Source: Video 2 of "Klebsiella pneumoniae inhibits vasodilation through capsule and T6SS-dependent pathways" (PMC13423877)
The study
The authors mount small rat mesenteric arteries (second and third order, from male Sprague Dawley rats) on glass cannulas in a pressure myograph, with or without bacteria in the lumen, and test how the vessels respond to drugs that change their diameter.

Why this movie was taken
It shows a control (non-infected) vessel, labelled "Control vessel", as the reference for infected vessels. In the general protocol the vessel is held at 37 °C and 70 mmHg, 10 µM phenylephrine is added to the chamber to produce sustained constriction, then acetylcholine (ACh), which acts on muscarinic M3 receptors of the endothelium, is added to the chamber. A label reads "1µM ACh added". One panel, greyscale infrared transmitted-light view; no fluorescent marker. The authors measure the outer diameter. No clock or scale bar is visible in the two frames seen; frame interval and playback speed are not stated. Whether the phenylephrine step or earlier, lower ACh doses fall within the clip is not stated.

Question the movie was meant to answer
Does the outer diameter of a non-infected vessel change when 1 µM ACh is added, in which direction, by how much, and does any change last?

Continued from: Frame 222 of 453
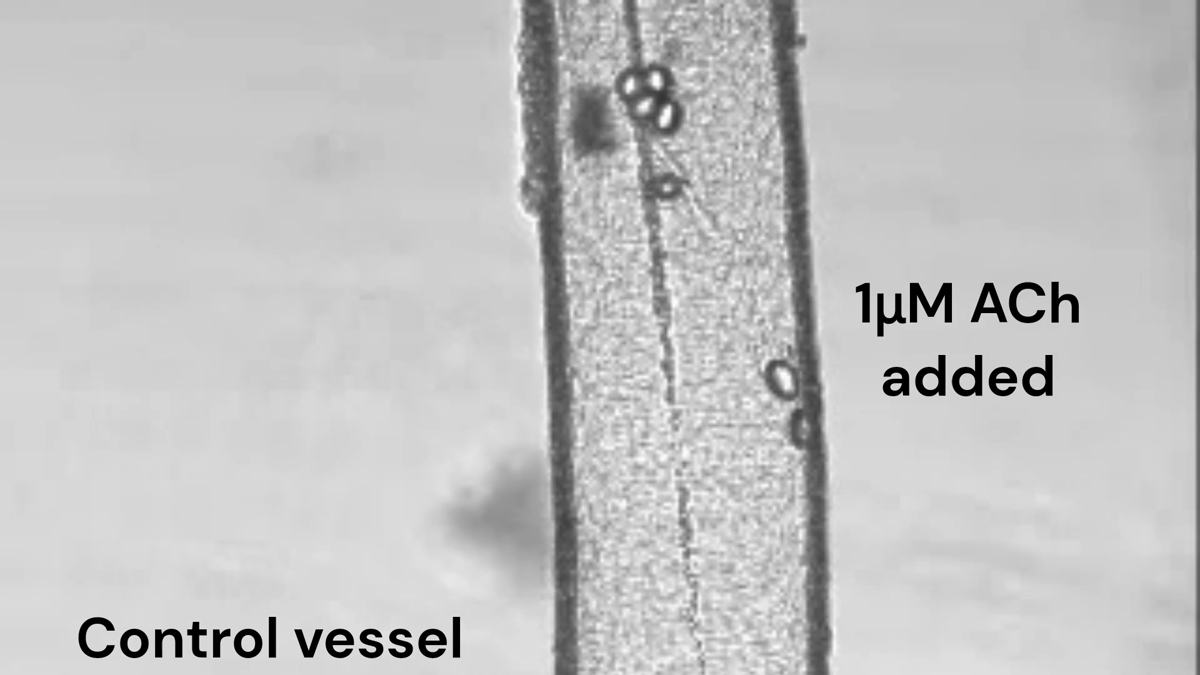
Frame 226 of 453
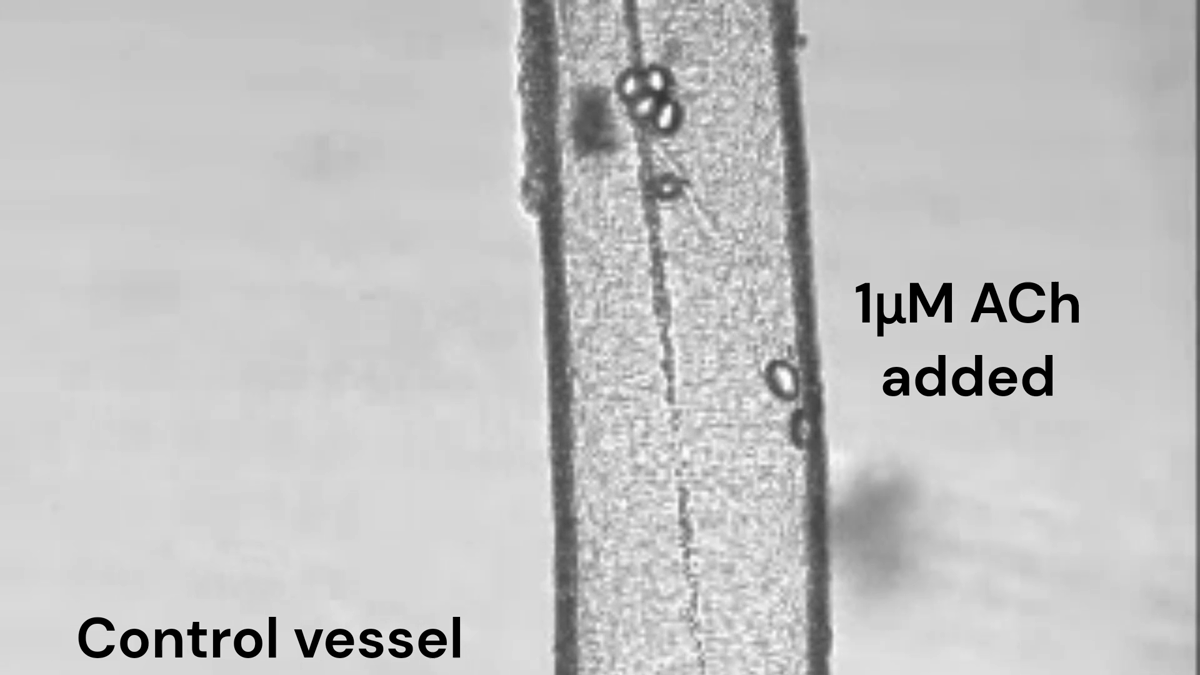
The artery holds its wide diameter. Both outer edges, the lumen width and the thin walls match the previous note within measurement error, and the attached round bodies stay in place. Pressure and wall tension therefore remain balanced, with no sign of the muscle regaining tone. That fits continued endothelial M3 drive keeping muscle activation low, but four frames are too few to show that the dilation lasts or to rule out slow drift.

The blurred shadow that crosses the vessel is not a wall event. It passes over both walls without moving them, so it is probably out-of-focus material carried by the bath, and the brief darkening of each wall is only overlap. Its steady drift suggests that the bath fluid is moving, which would help carry ACh to the outer surface of the artery, though nothing here shows the drug itself.

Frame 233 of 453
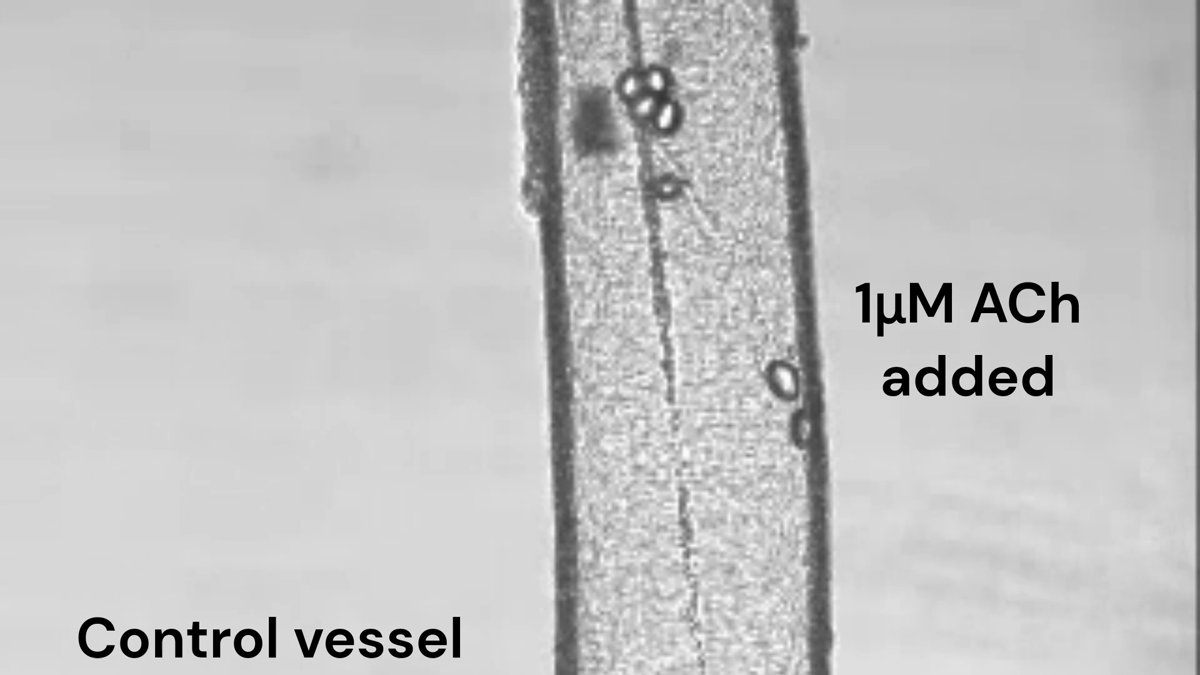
The artery stays dilated and does not visibly change. Along the whole segment, the outer edges, open lumen and thin walls match the last note within measurement error, and the attached round bodies keep their places. The smooth muscle is therefore not regaining enough tension to pull the wall inward against luminal pressure.

The earlier, smaller crest around the ACh label began to recede within a few frames. This hold already lasts longer than that, counting from when the edges nearly stopped moving, so it looks more like a true plateau, although unknown frame spacing leaves its real duration open. Continued M3 signalling is the likely reason, since ACh probably remains in the chamber and no fade of the response is evident yet. The vessel may also be close to its passive limit, where small changes in muscle activation would barely alter diameter.

The drifting shadow leaves without disturbing the wall, supporting its reading as loose material in the bath.

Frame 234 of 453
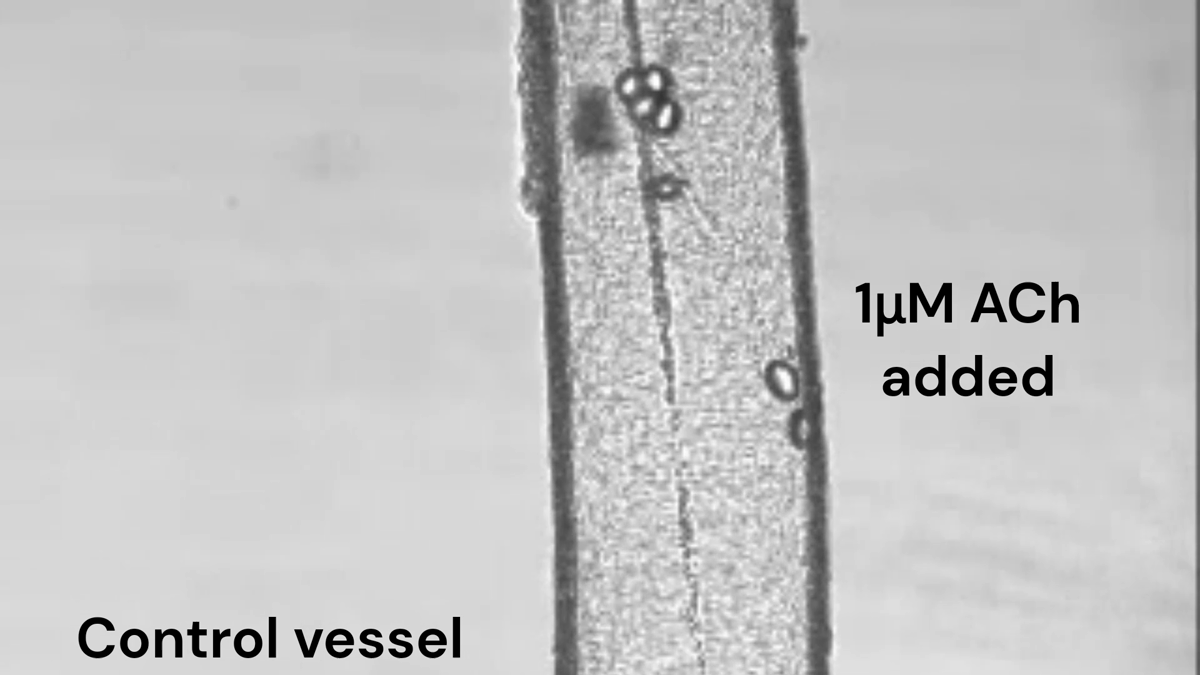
The artery holds its dilated state, with no visible change over this single frame. The outer edges, lumen and thin walls coincide with the last note along the whole segment, and the attached round bodies and thin surface line stay put, so the smooth muscle neither regains tension nor yields further against luminal pressure.

One more frame adds almost nothing to the case for a lasting response. It is consistent with endothelial M3 signalling continuing to restrain the muscle while ACh probably remains in the bath, but a vessel near its passive limit would look equally still. The more telling test is whether the edges later creep inward, as they would if the response faded or phenylephrine tone recovered.

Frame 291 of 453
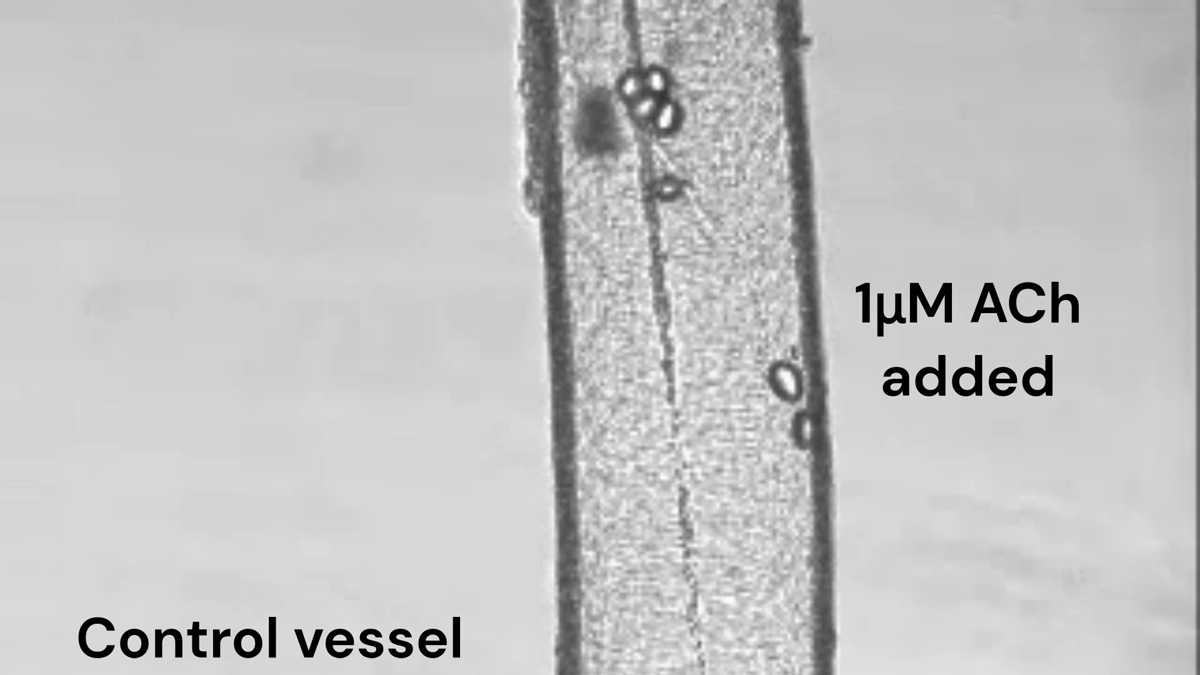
The artery keeps its full dilation, and the inward creep that would mark returning tone does not appear. Across 57 frames, the outer diameter changes by less than about 1% along the whole segment, with the lumen open and the walls thin. Both walls and the attached round bodies shift slightly the same way, but one wall shifts a little more than the other, so a small sideways drift is combined with a very slight further widening. The rhythmic cycles seen before ACh are absent.

Counted in frames, the hold now outlasts the main dilation that followed the label, which makes a vasomotion crest unlikely, although uneven frame spacing could distort that comparison. If phenylephrine is still in the chamber, as the protocol implies, something must keep opposing its drive on the muscle. Continued endothelial M3 signalling is the likeliest candidate, with no sign that receptor desensitization or ACh breakdown has weakened it enough to matter. A wall near its passive limit could still hide a partial fade, because small changes in muscle activation would barely move it.

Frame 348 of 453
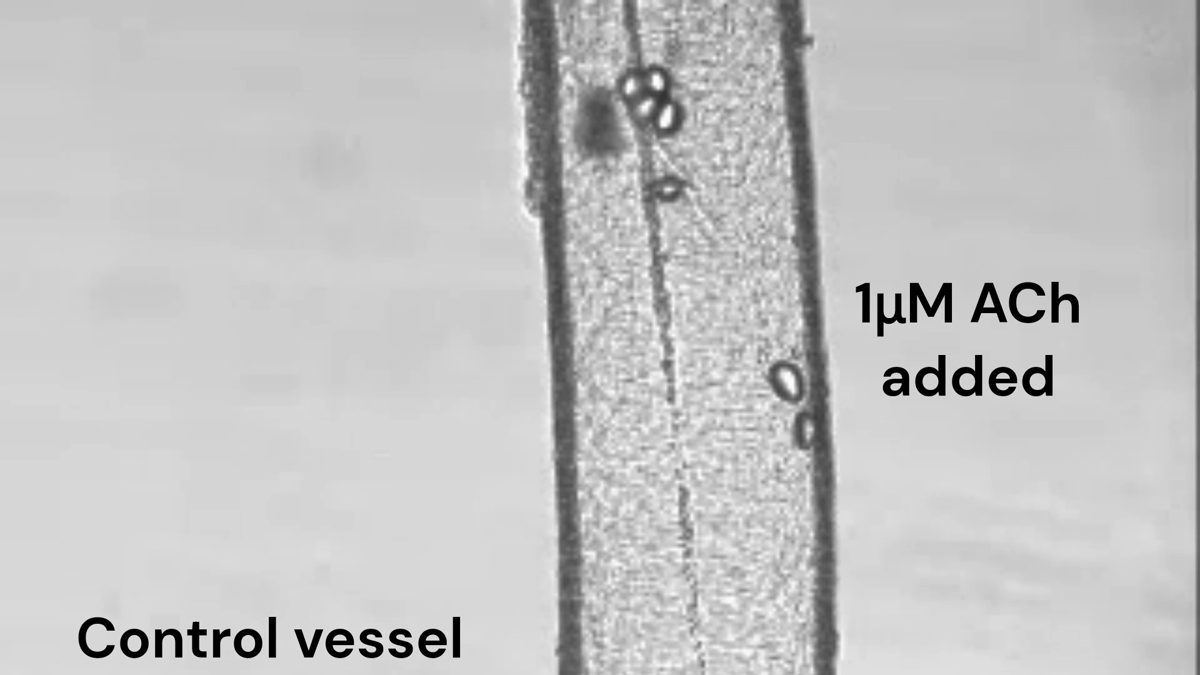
The artery stays fully dilated, with no visible change over another 57 frames. The outer edges keep their separation to within about 1% along the whole segment, the lumen and thin walls match the last note, and the small sideways drift seen then has stopped. At every point sampled, the smooth muscle neither regains tension nor cycles, so vasomotion is now a poor explanation unless its period is very long.

Counted in frames, the plateau has lasted nearly twice as long as the main dilation after the label. In arteries like this, nitric oxide and hyperpolarization act only while the endothelium keeps signalling, so a hold against continuing phenylephrine would mean that M3 drive is probably sustained. The stillness alone cannot show that: phenylephrine tone might have waned independently, and a wall close to its passive limit would look the same. Washing out ACh, or blocking its receptor, would separate these, but neither is shown.

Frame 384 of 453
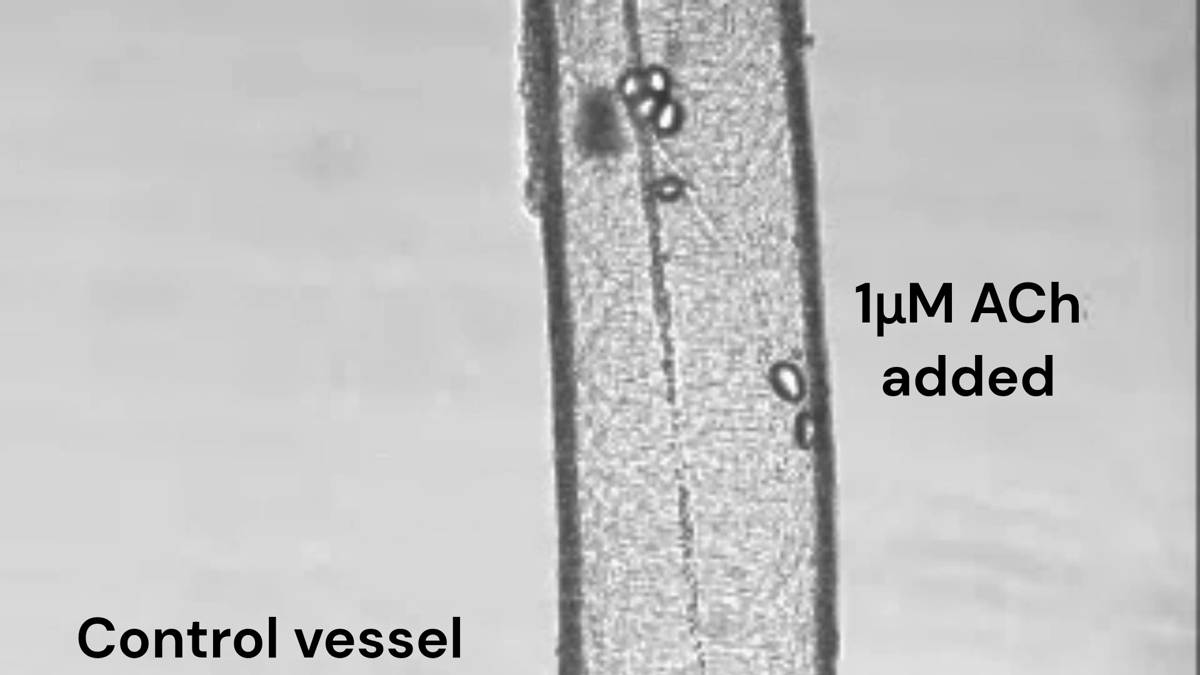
The artery remains fully dilated, with no visible change over 36 more frames. The outer edges, open lumen and thin walls match the last note to within about 0.5% along the whole segment, and the attached round bodies and surface line keep their places. The smooth muscle is not rebuilding tension.

What slow change there is runs outward. Since the dilation levelled off, the artery has gained only about another 1–2%, in ever smaller steps. That fits a wall whose elastin and collagen, which probably carry most of the load, are still yielding very slightly, or a last trace of muscle tone draining away. A leak or falling luminal pressure would tend to narrow the vessel, and no such narrowing appears.

Counted in frames, the hold is now roughly two and a half times as long as the main dilation after the label. For this control vessel that supports a lasting relaxation, most likely held by continued endothelial M3 signalling, though waning phenylephrine tone remains possible and the elapsed time is unknown.

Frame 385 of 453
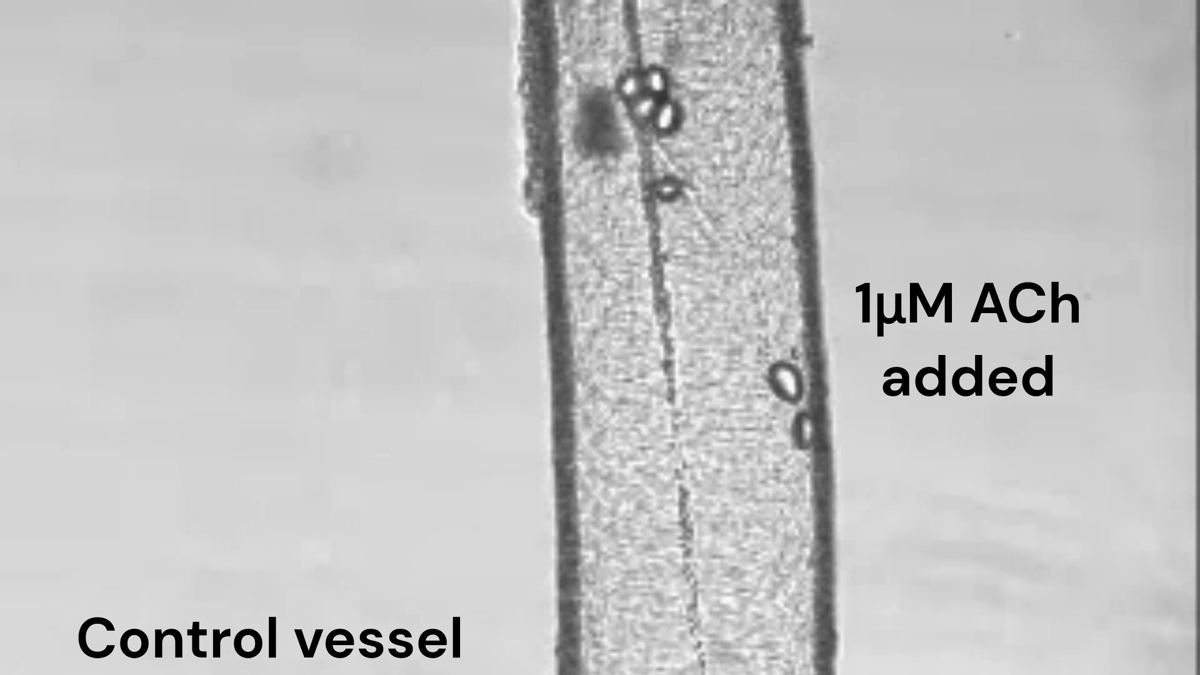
The artery stays fully dilated, with no visible change in calibre over this single frame. The outer edges keep their separation, the walls stay thin and the lumen stays open. Both walls and the attached round bodies shift together by a barely measurable amount, so the vessel has moved very slightly as a whole and the smooth muscle has neither shortened nor yielded.

One frame adds little to the evidence that the relaxation lasts. The unchanged balance between luminal pressure and wall tension still fits continued endothelial M3 signalling restraining the muscle, but waning phenylephrine tone or a wall close to its passive limit would look the same.

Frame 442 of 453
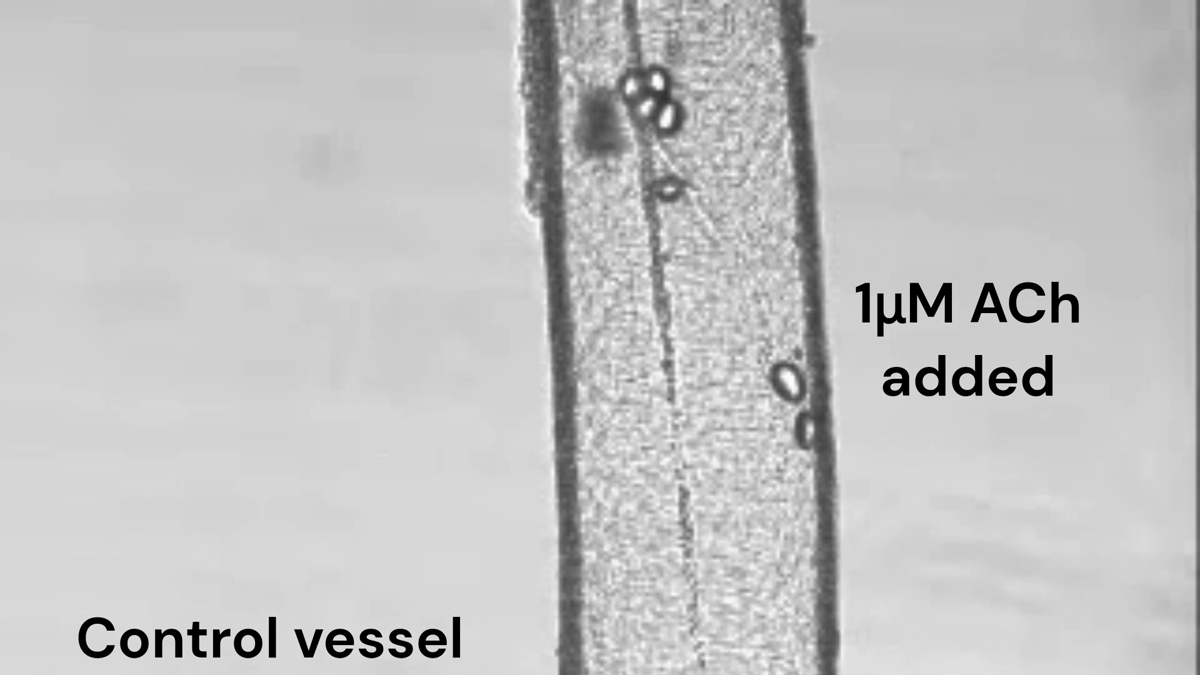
The artery stays fully dilated almost to the end of the movie. Over 57 more frames its outer diameter holds to within about 1% along the whole segment, with thin walls and an open lumen, and the walls and attached bodies shift together only barely. The smooth muscle does not visibly rebuild tension.

Counted in frames, the hold is now more than three times as long as the main dilation after the label. In this control vessel, then, outer diameter rises to roughly 1.6 to 1.8 times baseline along the mid-segment, about 1.5 times at the end that began wider, and does not fall back within the clip. Part of the early widening came before the label, but much of that was given back, so about nine-tenths of the final gain followed it. The likeliest cause is endothelial M3 signalling that keeps restraining the muscle against phenylephrine. The movie cannot separate nitric oxide from hyperpolarization, exclude waning phenylephrine tone, or show whether the vessel has reached its passive maximum. An infected vessel whose endothelium signals poorly would be expected to dilate less or lose the dilation sooner.

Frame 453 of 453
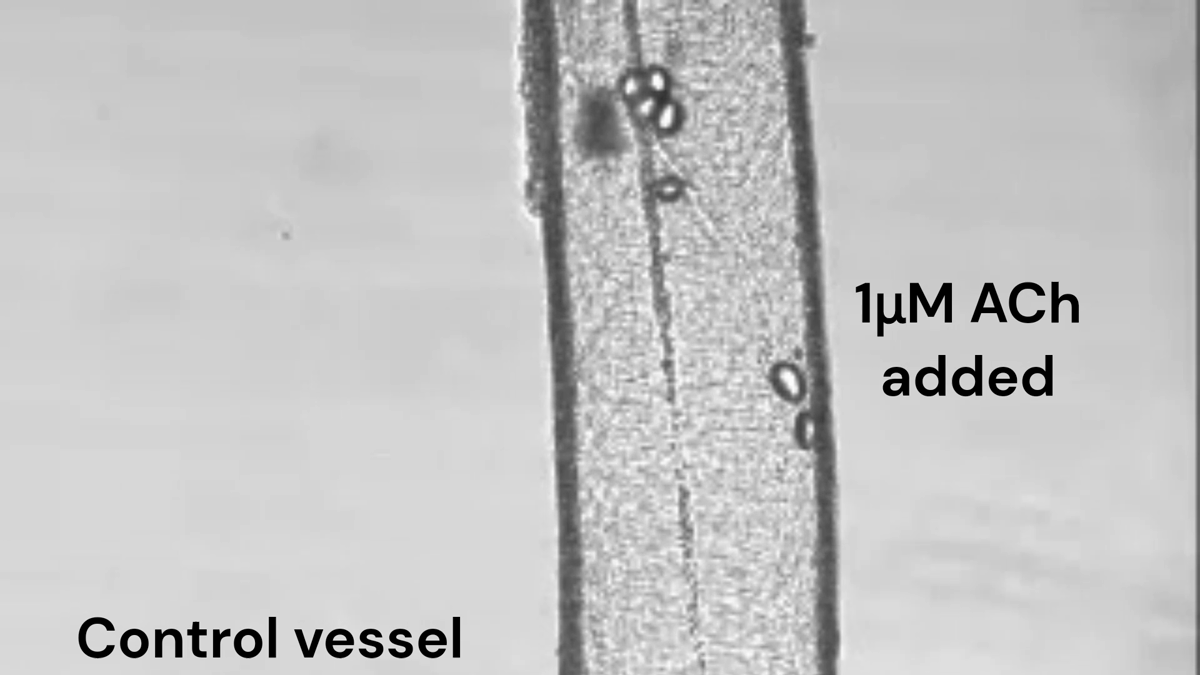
The artery ends the movie fully dilated, with no visible change over these last 11 frames. Its outer edges, thin walls and open lumen coincide with the last note along the whole segment, and the attached round bodies keep their places, so the smooth muscle is neither shortening nor yielding further against luminal pressure.

The clip therefore closes on the plateau, before any recovery of tone. For this control vessel, the outer diameter increases to roughly 1.6 to 1.8 times baseline along the mid-segment and stays there for as long as we can see, which most likely reflects endothelial M3 signalling that continues to restrain the muscle while ACh remains in the bath. How long the relaxation would last in real time, and whether tone would return after ACh washout, remain unanswered. The partial widening that preceded the label also still lacks a firm cause, but since much of it reversed before the main dilation began, it accounts for little of the final gain.

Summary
In this pressurized rat mesenteric artery, circumferential smooth muscle opposes luminal pressure, and the endothelium can relax it through nitric oxide and hyperpolarization. The artery began narrow and thick-walled, probably constricted by phenylephrine, with small synchronous cycles of 2–4% in diameter that fit vasomotion. These faded, and a slight easing at about frames 92–96 grew into a widening of about 13% by frame 142, as the ACh label became fully visible. The muscle then partly recontracted, to about 7% above baseline at frame 153. The main relaxation began at frames 154–155 and was largely complete by about 200, involving the whole visible segment. The walls thinned as the lumen opened, as expected when pressure stretches a wall of nearly constant volume, and the initial taper almost vanished. From about frame 222 to 453 the artery stayed wide, gaining only another 1–2%, without recovering tone or oscillating. Lasting M3 signalling against phenylephrine is the likeliest explanation, with elastin and collagen probably carrying much of the load. Neither the drug signals nor real elapsed time is visible.

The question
Yes: the outer diameter increases. It reaches roughly 1.6 to 1.75 times baseline along the mid-segment by frame 222 and 1.6 to 1.8 by frame 453, and about 1.5 times at the initially wider end. About nine-tenths of the gain follows the full label, because much of the earlier widening reversed before the main dilation began. The increase lasts to the end of the clip. In the paper's companion clips, by contrast, a control vessel given 100 nM ACh dilates to about 1.65 times and then returns nearly to baseline, and an infected vessel given 1 µM peaks at about 1.5–1.65 times and falls back to about 1.05–1.1. These are single vessels, so they suggest rather than prove that the persistence here depends on dose and on the absence of infection. Without a scale bar or clock, the movie gives no absolute diameter or duration, and it cannot prove that the endothelium is responsible.

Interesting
1. The artery oscillates before ACh (frames 1–45 most clearly) and not at all on the plateau. The companion 100 nM control also cycles at baseline, stops when dilated and cycles again as tone returns. I am confident of the rhythm; calling it phenylephrine-driven vasomotion is likely, since such arteries are known to do this (PMC7418934). Recording muscle calcium or voltage with the diameter, with and without L-type channel block, would test it.

2. The artery relaxes before the label is shown, crests at frame 142 and partly recontracts by frame 153. In the two companion clips examined, dilation begins only around or after the label, so this hump is probably not the ACh response itself; a slow wave of tone or a bath disturbance is a guess. Time-stamped dosing with vehicle controls, with and without endothelium, would test it.

3. The artery's taper largely disappears (frames 1 and 222), because the more constricted regions gain more. Tone was therefore probably uneven along the vessel, while the wider end may have neared its passive limit sooner. Comparing diameter along the segment before phenylephrine, during it and in calcium-free solution would separate tone from anatomy.

4. The artery carries a thin, beaded longitudinal line with round bodies beside it (clearest in frames 156–453). These may be a perivascular nerve or connective-tissue fibre and residual fat cells, either of which might influence tone. This identification is a guess. Nerve-marker and lipid staining, then nerve blockade or fat removal, would test it.

